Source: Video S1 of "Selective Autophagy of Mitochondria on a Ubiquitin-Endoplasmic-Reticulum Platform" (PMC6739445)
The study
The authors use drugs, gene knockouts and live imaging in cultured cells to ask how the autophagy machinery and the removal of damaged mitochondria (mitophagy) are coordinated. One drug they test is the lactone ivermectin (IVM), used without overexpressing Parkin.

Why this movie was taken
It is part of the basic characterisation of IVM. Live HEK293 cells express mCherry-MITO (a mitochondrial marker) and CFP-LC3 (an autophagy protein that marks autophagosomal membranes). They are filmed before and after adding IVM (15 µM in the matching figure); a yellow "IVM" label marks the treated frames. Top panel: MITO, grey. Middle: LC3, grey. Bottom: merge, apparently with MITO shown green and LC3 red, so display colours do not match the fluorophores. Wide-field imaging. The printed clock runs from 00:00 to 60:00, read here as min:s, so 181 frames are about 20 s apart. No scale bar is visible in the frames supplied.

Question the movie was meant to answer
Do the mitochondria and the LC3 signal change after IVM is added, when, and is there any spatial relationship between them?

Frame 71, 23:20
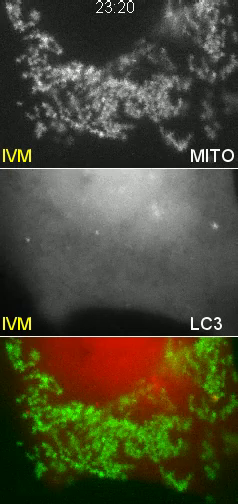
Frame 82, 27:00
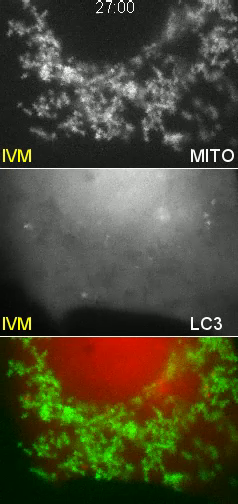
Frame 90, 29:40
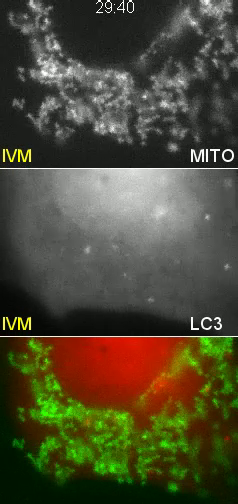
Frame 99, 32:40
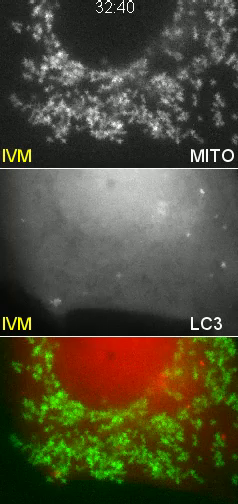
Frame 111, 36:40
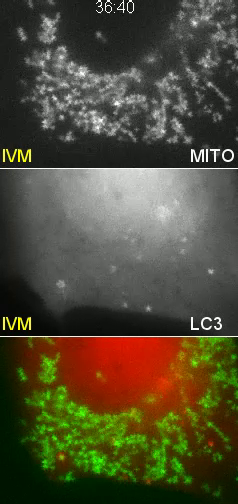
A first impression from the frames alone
An LC3 structure seems to exist and travel for minutes before it captures a mitochondrial fragment. Seen: a compact LC3 punctum at the left margin is followed by a bright one below the nucleus (frames 88-93). LC3 then crosses to the lower-left corner by frame 98, overlaps a small mitochondrial piece there, widens, and is a ring around it by frames 109-111. Established: mitophagy models usually have phagophore membrane nucleating on or beside the marked mitochondrion. Inference: if this is one object, LC3-positive membrane was delivered to its cargo and expanded after arrival, so recruitment by transport may supplement local nucleation. Alternatives are that it already carried an unresolved mitochondrial piece, or that a second phagophore formed in the corner.

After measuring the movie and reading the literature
Roaming autophagy spot later encloses a mitochondrial fragment
In one event in one drug-treated human cell, a spot of autophagy membrane that had existed for about 11 minutes seems to cross the cell in fast jumps and then surround a piece of mitochondrion, although it had already been touching mitochondria and three links in its track cannot be proved.

This rests on one event in one cell. The tests that would settle it - fast 3D imaging, a DFCP1, ATG13 or ubiquitin marker, microtubule disruption - cannot be run on this movie, and among four LC3-labelled events in the paper's other movies three show LC3 arising at the cargo.

The LC3 spot is real and earlier than the first reader said: at the left margin from about frame 61-65. It hovers there to frame 83, jumps 36 and 32 pixels to below the nucleus, stays until 93, then moves in 18-30 pixel steps to the lower-left corner by 98. No repeated frames were found and the cell does not drift. Integrated LC3 is 1422-2284 units at 83-96 and 2664-3069 at 97-100, but the rise begins before arrival and later falls back. One bright spot occupies the region at 88-93 and again at 98-101, so one object is the simplest account. It is not proved: the 83-85 jump is long, two spots coexist at 94-96, the 97-98 step is 30 pixels, and focus changes at 93-94.

Engulfment at the corner is better supported. Mitochondria were there at 94-97. From 98 the mitochondrial signal is, on average, centred in the LC3 structure and moves with it; LC3 becomes hollow at 105-116, although the central dip is only 14-18% and near the resolution limit, and the core is weak in some frames.

"Empty before capture" is weaker. At the margin the spot was significantly associated with mitochondrial signal (41.6 against 22.4 expected), with a flat profile: contact, not a core. In transit there was no excess over equally dense surroundings (p=0.19). A small or displaced piece in that crowded, slightly blurred region could escape detection. The reader's refuting condition, mitochondria moving with the spot, is neither met nor excluded.

The nearest precedent is in the source: in Video S2B one LC3/DFCP1 structure converges on a large fragment and joins its ring, reported as coalescence in Fig. 4B. The authors also say fragments move long distances during engulfment, which favours co-transport. Fig. 1D prints frame 31:00 without comment on travel. Other papers I opened treat recruitment versus local formation as open, or favour local formation. What remains new is a single long run before engulfment; a few searches do not show it is unreported.

Seen: a spot's positions, brightness and overlap. Inferred: that it is one object. Untested: the transport mechanism, whether it was an open phagophore, and where it nucleated. The data say nothing about how common this is.

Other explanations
1) The structure already held or was bound to a small mitochondrial piece and they moved together (about 34%). FOR: mCherry enriched at 65-83, strongly 74-83; local peaks under the spot at 91 and 93; the paper says targeted fragments 'can move long distances around the cell while being engulfed'. AGAINST: flat profile at the margin; no excess in transit (34.4 vs 60-65 after 98). That null is not exclusion: transit crosses dense, slightly blurred mitochondria, the detection power there was not measured with a known carried fragment, and sequential channels could offset a moving piece.
2) A different LC3 structure came into focus or formed at the corner (about 20%). FOR: 30 px jump, focus step at 93-94, ambiguous pair at 94-96, other spots fade. AGAINST: it is at full brightness within 20 s, whereas LC3 in mmc3a and mmc5b brightens over minutes.
3) A finished autophagosome or endolysosome lying beside a fragment (about 4%). AGAINST: centred mitochondrial core moving with it from 98 to 116.
Noise is unlikely: DoG peaks are 35-66 in frames 83-101 except the dim frame 84 (about 22).

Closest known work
Nearest, opened: PMC6739445 (source; passages, Fig. 4B, Video S2B). Same: DFCP1/LC3 structures converge on one mitochondrial fragment in IVM-treated HEK293 cells, and fragments travel during engulfment. Left as new, from 1 event: a run of several micrometres by an LC3 spot with no detectable central mitochondrial core, ending in engulfment.
PMC8143212 (passages opened): ATG13 dynamics and model of IVM mitophagy; nothing on LC3 transport in those passages.
PMC6693467 (passages opened): calls de novo versus recruited phagophores unclear; its Salmonella evidence is ULK recruitment and WIPI2 membranes at cargo.
PMC7480101 (passages opened): OPTN-ATG9A supports de novo membrane formation near ubiquitinated mitochondria.
Abstracts only, not opened: PMC5780041, PMC6345886, PMC6393429 (membrane recruitment or initiation near mitochondria in Parkin mitophagy).

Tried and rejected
Repeated frames (frames 70-115 checked) and stage drift (LC3 registration 0-0.1 px, frames 76-111) as causes of the jumps: not found. Using the smaller spot at 95: mCherry result unchanged (p=0.18), identity still ambiguous. The mild in-transit mCherry enrichment of an unmatched null (p=0.035) disappeared with density matching (p=0.19). Windows 69-71 and 74-83 were chosen after seeing data; p values are not corrected for several windows, and frames are not independent.

